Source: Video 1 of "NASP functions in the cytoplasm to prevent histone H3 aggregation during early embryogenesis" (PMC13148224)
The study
The authors film living Drosophila embryos in the first hours of development, when the nuclei divide rapidly in a shared cytoplasm using histones supplied by the mother. They compare embryos laid by wild-type mothers with embryos laid by mothers lacking NASP, a protein that binds histone H3, and ask what NASP does for H3.

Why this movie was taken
It is an example of the live imaging used to measure entry of H3.2 into nuclei. The embryo carries H3.2 fused to the fluorescent protein Dendra2, in its unconverted (green) form, shown here in grey; brightness reports the amount of tagged H3.2. The caption gives nuclear cycles 10–14 but not the mother's genotype (wild type or NASP mutant). Single panel, Airyscan confocal; stacks were 16 planes 1 µm apart, at 25°C. The frame interval is given as 30 s in the text and 45 s in the methods. The printed clock runs from 00:00 to 59:30 (apparently min:s). Scale bar 20 µm.

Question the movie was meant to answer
Where is the tagged H3.2 signal, and how, if at all, does it change over successive nuclear cycles?

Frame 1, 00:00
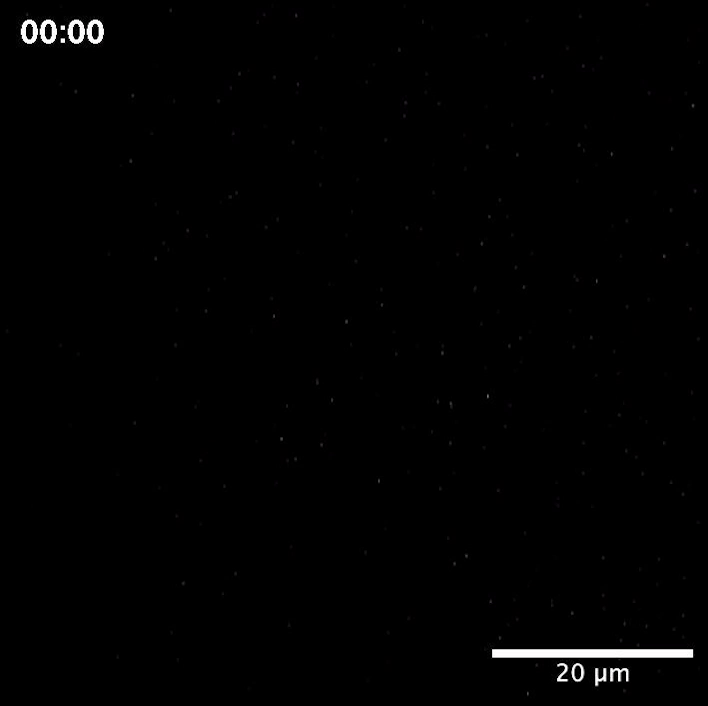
The early fly embryo is a syncytium: its nuclei share one cytoplasm and, at around cycle 10, reach the cortex, where they divide nearly in synchrony until cycle 14, when cells form. Cycles this short leave little time to make new protein, so the mother stocks the egg with histones. After each mitosis the nuclei rebuild their envelopes, import H3.2 with H4, and deposit it into chromatin behind the replication forks. Because nuclear number doubles each cycle, more nuclei draw on the same cytoplasmic pool. NASP binds H3 and, from earlier work, protects the maternal supply from degradation; the paper asks what else it does for H3. H3.2-Dendra2 shows where that supply sits, though this mother's genotype is not given.

At the start, no nucleus in view has accumulated enough tagged H3.2 to stand out: there are no discs or mitotic figures, only sparse, dim specks far smaller than a nucleus. These could be detector noise or small cytoplasmic particles, and one frame cannot tell. The nuclei may not yet have reached the imaged layer, or may hold too little tagged histone to show at this display setting. A dark cytoplasm therefore does not mean that the maternal pool is absent, since diffuse protein could fall below the display threshold.

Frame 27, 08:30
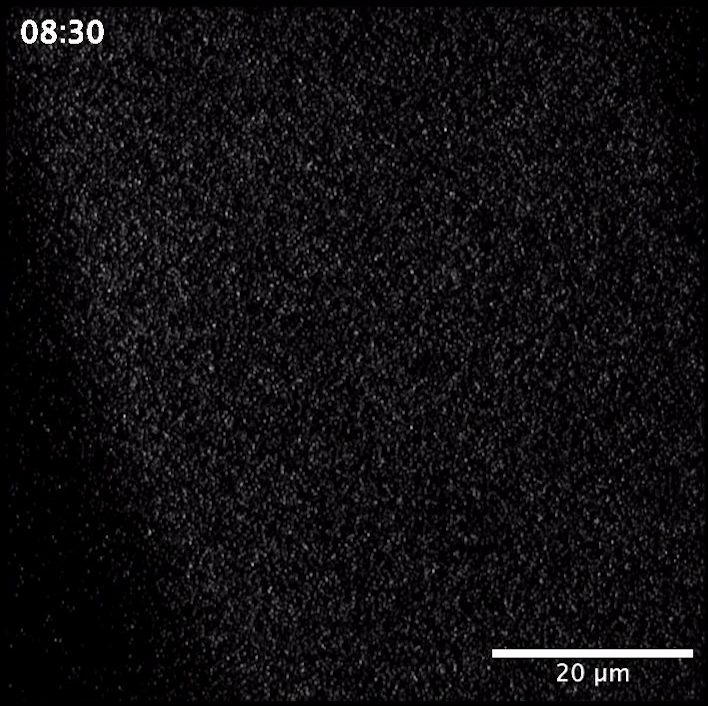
No nucleus in view has yet gathered tagged H3.2; the embryo shows only a diffuse signal whose source is uncertain. A fine, even grain brightens steadily and fills the embryo's area, ending at a soft margin with a near-dark zone beyond, probably where the curved surface leaves the imaged layer. It contains no nucleus-sized discs and no compact chromosomes. Because mitotic chromosomes keep their histones, division alone would not explain this absence; more likely the nuclei still lie deeper, or their H3.2 is too faint to show.

The brightening need not mean more H3.2. The imaged layer may be entering the embryo from outside, grazing first its outermost coat, where eggshell autofluorescence could contribute, and then the cortical cytoplasm. New protein from maternal mRNA, maturing Dendra2, or yolk-free cytoplasm gathering at the cortex would also brighten it. The first specks now look more like sparse photon noise from a weak diffuse signal than discrete particles.

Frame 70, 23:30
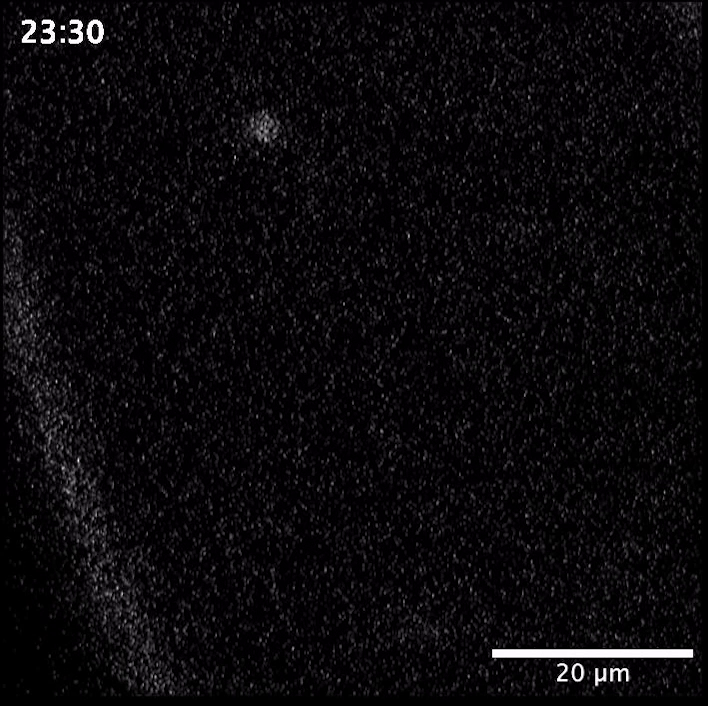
The embryo now shows its first discrete store of tagged H3.2, a blurred body 3–4 µm across that appears faintly by 21:00 and is clearer at 23:30 in nearly the same place. It is probably a nucleus, either rising into the imaged layer from the interior or importing H3.2; the small size could mean only its cap is sampled. It could also be a yolk nucleus, since it is alone.

The diffuse signal peaked near 11:00, then fell about threefold across the interior, but a rim about 5 µm thick remains at the embryo's edge, about as bright as the whole area was at its peak. That pattern fits one thin outer layer, first cut face-on and then edge-on as the imaged layer passed deeper while the embryo's outline widened. The layer could be eggshell, probably autofluorescent, or peripheral cytoplasm. Either way, the rise and fall need not track H3.2 supply, and one nucleus could not have drained so wide an area.

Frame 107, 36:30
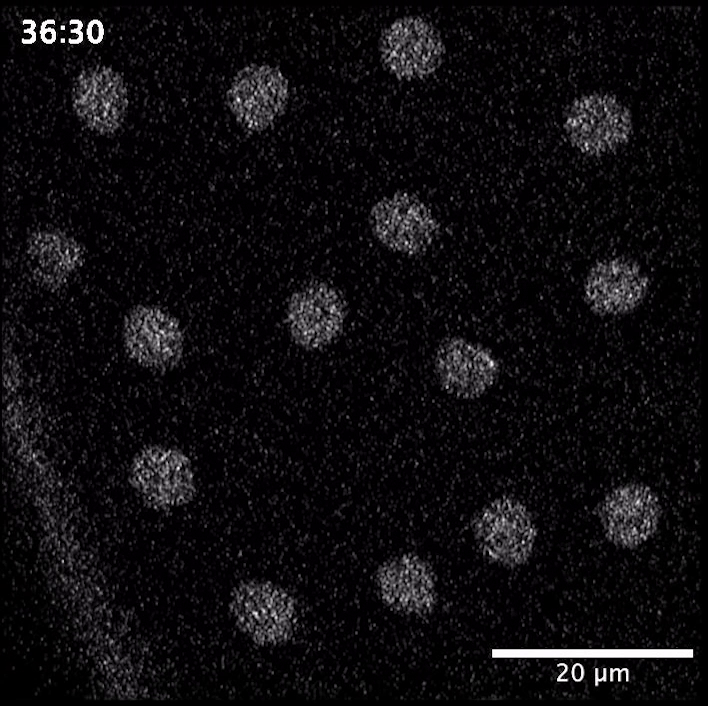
Cortical nuclei have now taken up tagged H3.2 and completed one near-synchronous division in full view. The lone body brightens and compacts at 24:00, and by 25:00 two bodies lie about 8 µm apart near its place, so it was probably a nucleus that divided, ending cycle 9. Other small bodies appear at 25:30, probably also new daughters. They become round nuclei about 7 µm across by 27:30 and 8 µm by 30:00. Growth with brightness maintained fits import and deposition during S phase, although rising into the imaged layer would add to the gain.

By 31:30 H3.2 sits on compact plates, so much of it is chromatin-bound; their brightness probably reflects packing. The surrounding cytoplasm brightens by about a fifth, as expected if unbound H3.2 escapes the opening envelope. At 33:30 the plates have parted into sister pairs, and by 36:30 these have swollen into about 6 µm nuclei, 15 in view against eight or nine plates, probably the cycle 10-to-11 division. Swelling dilutes the inherited H3.2 while import refills it, so mean brightness alone cannot separate the two.

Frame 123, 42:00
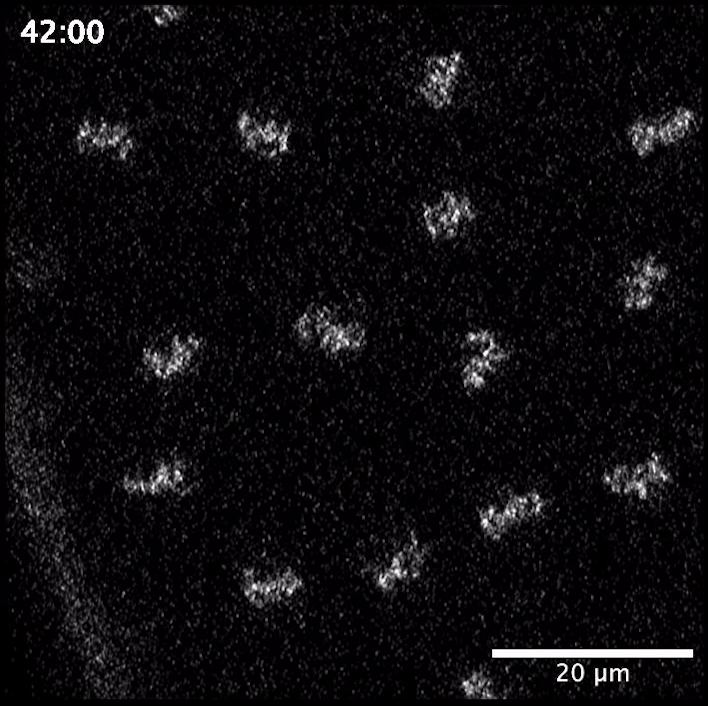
The nuclei have run through interphase and entered their second full mitosis in view. Between 36:30 and 40:00 they swell from about 6 to 8 µm while H3.2 brightness falls by only about a sixth. If the sections pass near their middles, that is roughly a 2.5-fold gain in volume, so the content of each nucleus about doubles and import has nearly kept up with dilution. The cytoplasm dims over the same minutes, as expected if it is the source; some of the gain is presumably deposited during S phase.

By 41:00 the nuclei look patchy and dimmer. Chromatin is probably condensing while unbound H3.2 escapes through a leaky envelope. In support, cytoplasm well away from any nucleus brightens by about a third between 40:30 and 41:30, just as the nuclei lose their even fill. By 42:00 H3.2 marks only compact, plate-like chromosomes. No anaphase shows yet; the nucleus nearest the rim leaves only haze, its chromosomes probably outside the imaged layer.

Plates to plates takes about 10 minutes, typical of cycle 11.

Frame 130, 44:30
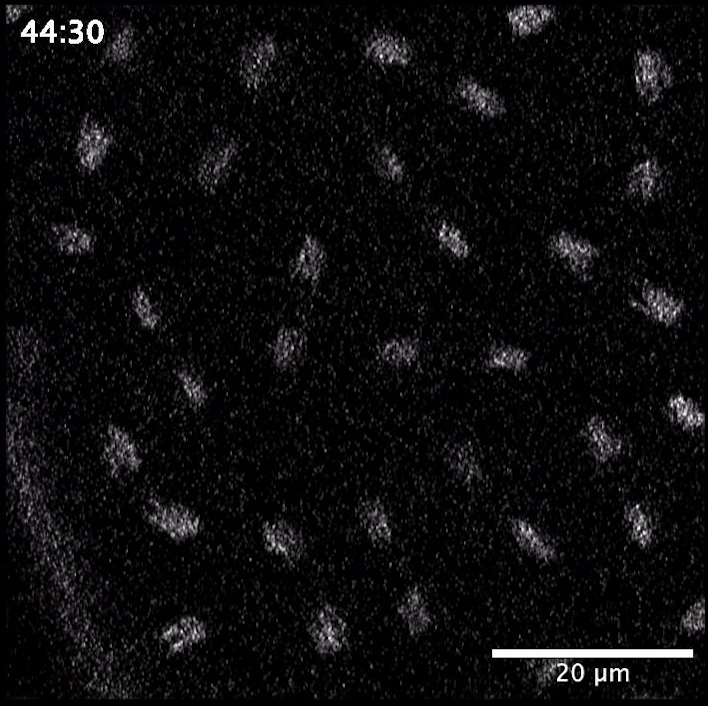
The metaphase plates have split, and each nucleus has passed its chromosomes, with tagged H3.2 still aboard, to two daughters. The plates hold until 43:30, probably until their kinetochores are correctly attached. Release is then abrupt: by 44:00 nearly all are separating, some already two masses and others still streaks along the spindle axis. By 44:30 sisters lie about 9–10 µm apart. The streaks and tapering ends are probably trailing chromosome arms, though movement during stack acquisition would exaggerate them.

About 16 plates plus the haze give some 33 bodies, close to a full doubling and consistent with cycle 11 to 12. One daughter appears beside the former haze, supporting the idea that those chromosomes lay outside the layer.

The daughters look dimmer than the plates. Each inherits half the chromatin, now loosening or smeared by movement, so this need not mean H3.2 loss; the cytoplasm does not brighten. Post-mitotic import cannot yet be judged, because the daughters remain small and have not swollen into round nuclei.

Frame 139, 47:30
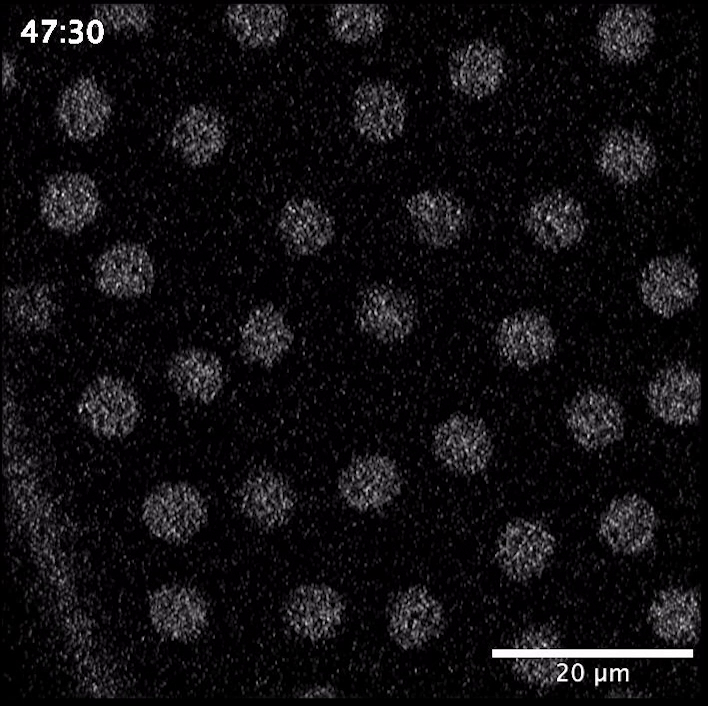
The daughter nuclei have returned to interphase and are refilling with tagged H3.2, probably as cycle 12. Until 45:30 they stay small and most dim, as expected if chromatin loosens before import catches up. The dip is uneven, with central nuclei fading most and some near the rim staying bright, so a shift in depth probably contributes. The nuclei also spread apart, mainly along one axis roughly parallel to the embryo's edge, by up to about 5 µm on one side between 44:30 and 45:30. From 46:00 they round up and swell quickly, from about 3.7 to 5.5 µm by 47:30, while brightness holds or recovers.

If the sections pass near their middles, that is roughly a threefold gain in volume. Decondensation alone would have diluted the inherited H3.2, so the nuclei have probably imported more through rebuilt envelopes. Much of it may be free H3.2 or H3.2 newly deposited in S phase, which starts almost immediately after mitosis in these cycles; the even fill cannot separate them.

Nearly all nuclei recover together, supporting intact, successful divisions. The cytoplasm fades slightly as they refill, the direction import would give.

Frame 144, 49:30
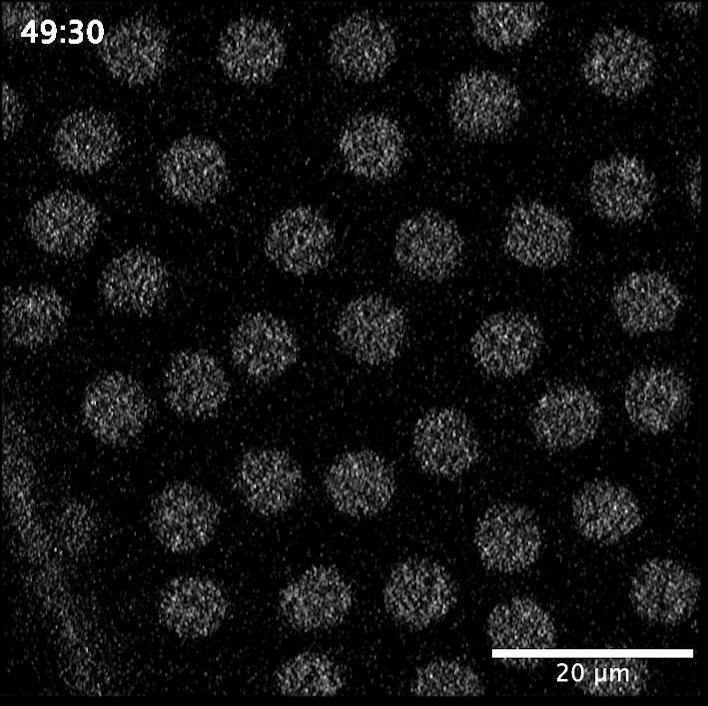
The nuclei are in mid-interphase, probably cycle 12, and still gaining tagged H3.2, though import no longer keeps up with their growth. They swell from about 5.5 to 6.5 µm while their average brightness falls by roughly an eighth. If mid-sections are being compared, volume rises about 1.6-fold, so the content of each nucleus still grows, by perhaps 40%. Added volume per minute is about two thirds of that in the earlier burst; free H3.2 may be running down, or the growing nuclei may be nearing their set size. The cytoplasm between them dims further, by about a quarter, which fits a pool being drawn into nuclei. The fill stays even, with no sign of chromosome condensation, so deposition onto replicating DNA remains an inference.

The nuclei also draw together again along the axis on which they spread after division, and others enter at the edges of the field, raising the count without division. Relaxing cytoskeletal forces probably drive this return. A dim nucleus near the rim brightens and a faint one appears beside it, probably reflecting depth rather than extra import.

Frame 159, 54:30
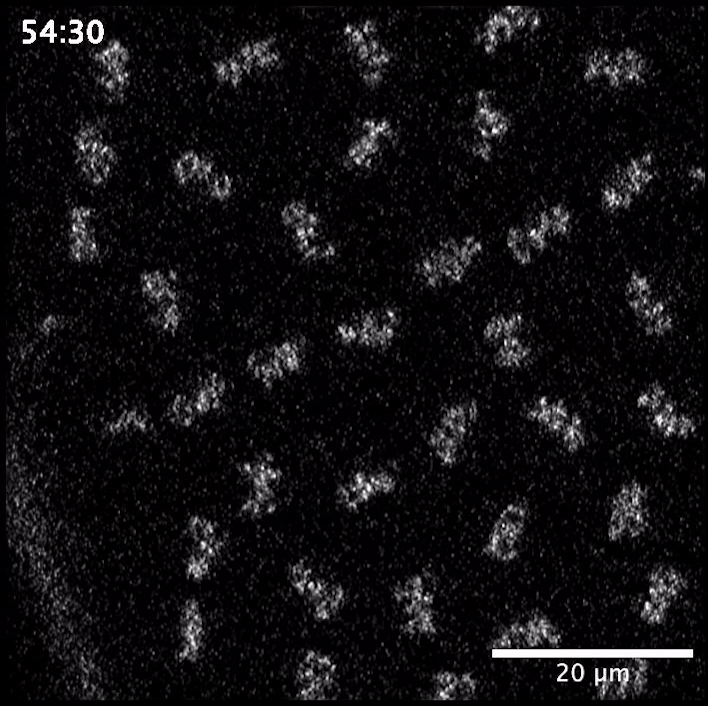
The nuclei complete interphase and enter another mitosis, probably ending cycle 12, about 12 minutes after the last plates formed. Until 53:00 they swell from about 6.5 to 7.4 µm, short of the 8 µm of the previous cycle, while brightness falls by a further eighth. If sections pass near their middles, volume rises about 1.5-fold and content by perhaps a quarter, so import continues but keeps slowing. A shared pool running down among more nuclei would explain this.

At 53:30 the fill turns patchy, and by 54:00 round nuclei have given way to ragged plates about 6 by 3 µm, marked by H3.2. The switch is near-synchronous, as expected from Cdk1 activation across shared cytoplasm. Cytoplasm well away from nuclei brightens by about half within 30 s of the fill breaking up, then holds, so some H3.2 was probably unbound and escaped through the opening envelope; in other fly embryos part of nuclear H3 is free before mitosis, a smaller part each cycle (PMC12678481). The compact chromatin is brighter mainly through packing. No plate has split, and their number roughly matches the nuclei.

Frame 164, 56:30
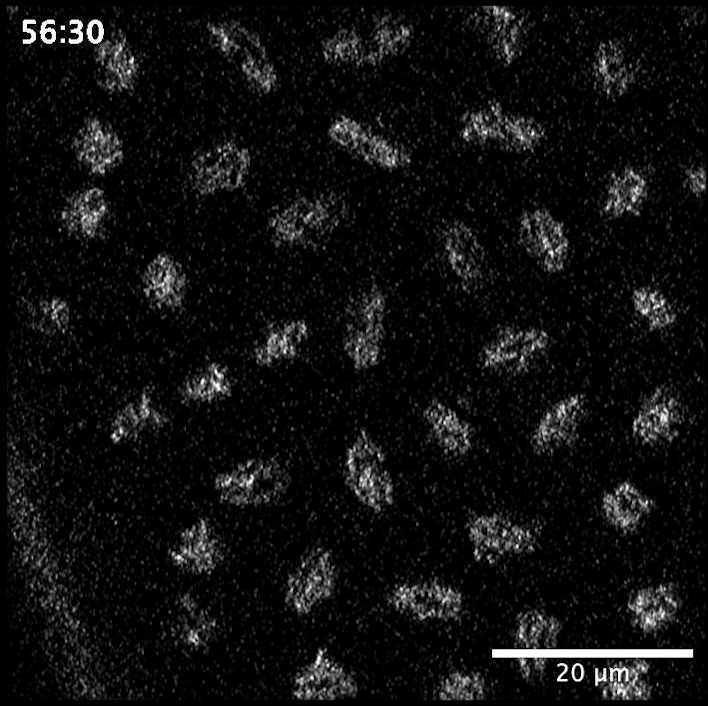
The chromosomes have entered anaphase, probably ending cycle 12. Until 56:00 each group stays plate-like, some bent or Y-shaped, probably as the last chromosomes align and the spindle checkpoint is satisfied. The hold, about 2 minutes from 54:00, is only slightly longer than last time, close to the sampling limit.

By 56:30 most groups have stretched at right angles to their former plates, along the presumed spindle axis, into ovals or bars roughly 7–8 µm long. Such a turn within 30 s points to sister separation, probably triggered by APC/C-driven cohesin cleavage, rather than nuclei reforming undivided. Dimmer centres fit sisters parting while chromosome arms still bridge or flank the gap. Few pairs are resolved, so successful separation is not yet shown. Several groups near the rim are shorter or rounder; their spindles may be tilted by the curved cortex, or lag slightly.

H3.2 stays with the chromosomes. Its dimming fits the same chromatin spread over a larger area, without requiring histone loss.

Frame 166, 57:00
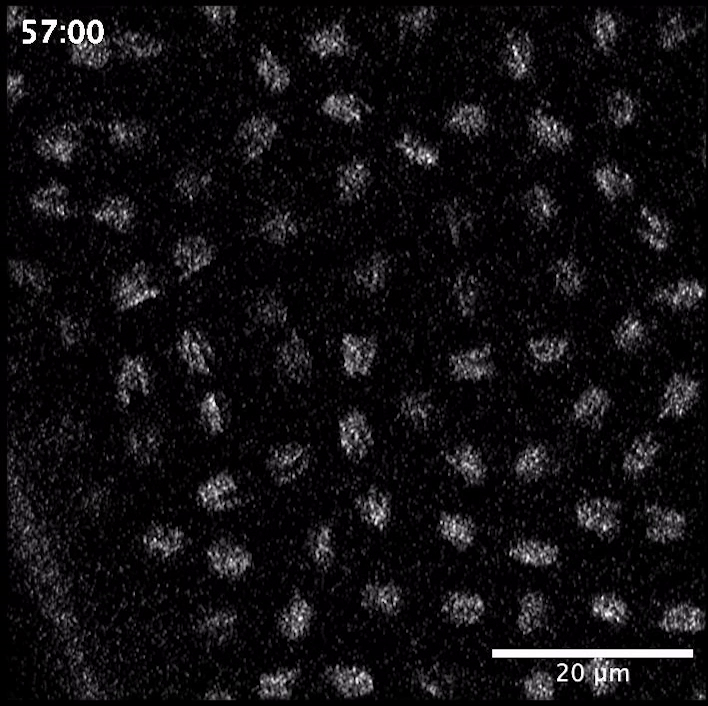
The dividing nuclei have completed chromosome segregation, and each has delivered tagged H3.2 to two daughters, probably ending cycle 12 and starting 13. About 39 elongated groups have become roughly 75 separate bodies, close to a full doubling. Sisters lie about 6–8 µm apart, mostly along the axis each group had stretched along, so the separations I inferred at 56:30 are now confirmed. The rounder groups near the rim have also split, so any lag was brief.

This spacing is a little tighter than the 9–10 µm at the same stage last cycle. Spindles shorten in other fly embryos as nuclei crowd, but these sisters may still be moving apart.

Most daughters are small, oval and somewhat dimmer, as expected from halved and probably loosening chromatin. Several sister pairs fade together, while others are uneven; unequal histone inheritance is unlikely, and spindle tilt or depth more probably explains the mismatch. No swelling is visible, so import in the new cycle cannot yet be judged.

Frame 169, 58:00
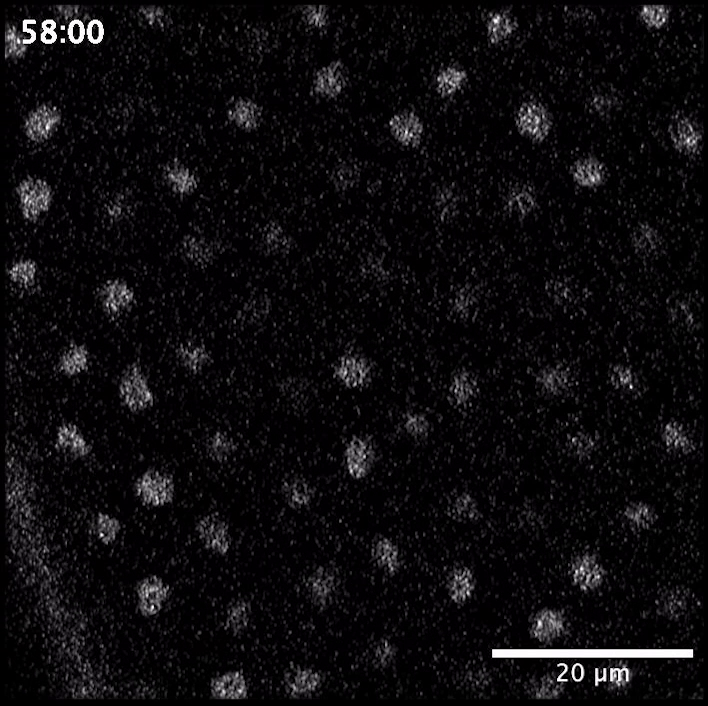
The daughter nuclei are completing mitotic exit, probably at the start of cycle 13, with no sign of refilling with tagged H3.2 yet. Their H3.2-marked chromatin has drawn in from ovals to rounder bodies about 3–4 µm across, as expected when trailing arms join the compact mass while envelopes reform. Without swelling, net import has not become visible.

The nuclei also spread apart, mostly along one axis roughly parallel to the embryo's edge: those toward one end move about 5 µm in a minute, while mid-field nuclei move less and motion across that axis is small. Several leave the view, so the lower count is not nuclear loss. The same axis carried the spreading after the previous division, so a coordinated flow or push along the embryo is likely; elongating spindles and microtubules pushing neighbours apart could drive it.

Many central nuclei nearly fade out while others nearby and toward the rim stay bright. Loosening chromatin could dim all of them, but such unevenness, also seen after the previous division, more likely reflects nuclei shifting in depth than selective H3.2 loss.

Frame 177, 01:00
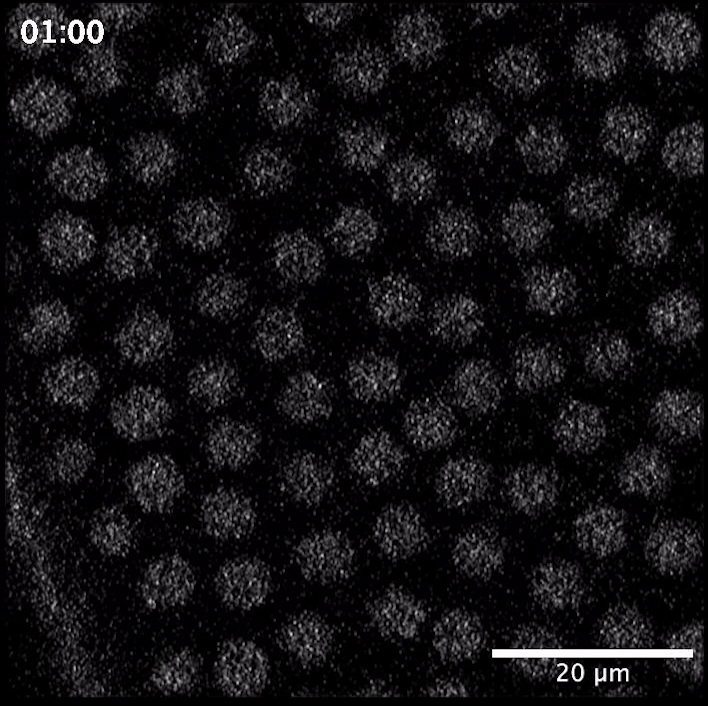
The nuclei have begun interphase, probably cycle 13, and are refilling with tagged H3.2 (the clock has passed one hour, so 01:00 means 61:00). From about 58:30 they become rounder and swell from about 3 µm to nearly 5 µm. The brighter nuclei near the rim dim moderately as they grow, but if sections pass near their middles, a volume gain of about fourfold outweighs that loss, so import through rebuilt envelopes has probably added H3.2. The cytoplasm loses about a quarter of its signal meanwhile, which fits uptake.

Swelling is visible near the rim first; central nuclei stay faint until about 59:30, then catch up. A slight wave of mitotic exit or a difference in depth could cause this lag, but their recovery argues against lasting H3.2 loss.

After about 59:00 the spreading reverses and nuclei draw back together along the same axis, refilling the field without division, as last cycle. Four minutes after separation they are smaller than the 5.5 µm nuclei of 47:30, which had taken three, and about a fifth dimmer. Sharing the import supply among more nuclei would give this, though two cycles cannot establish it.

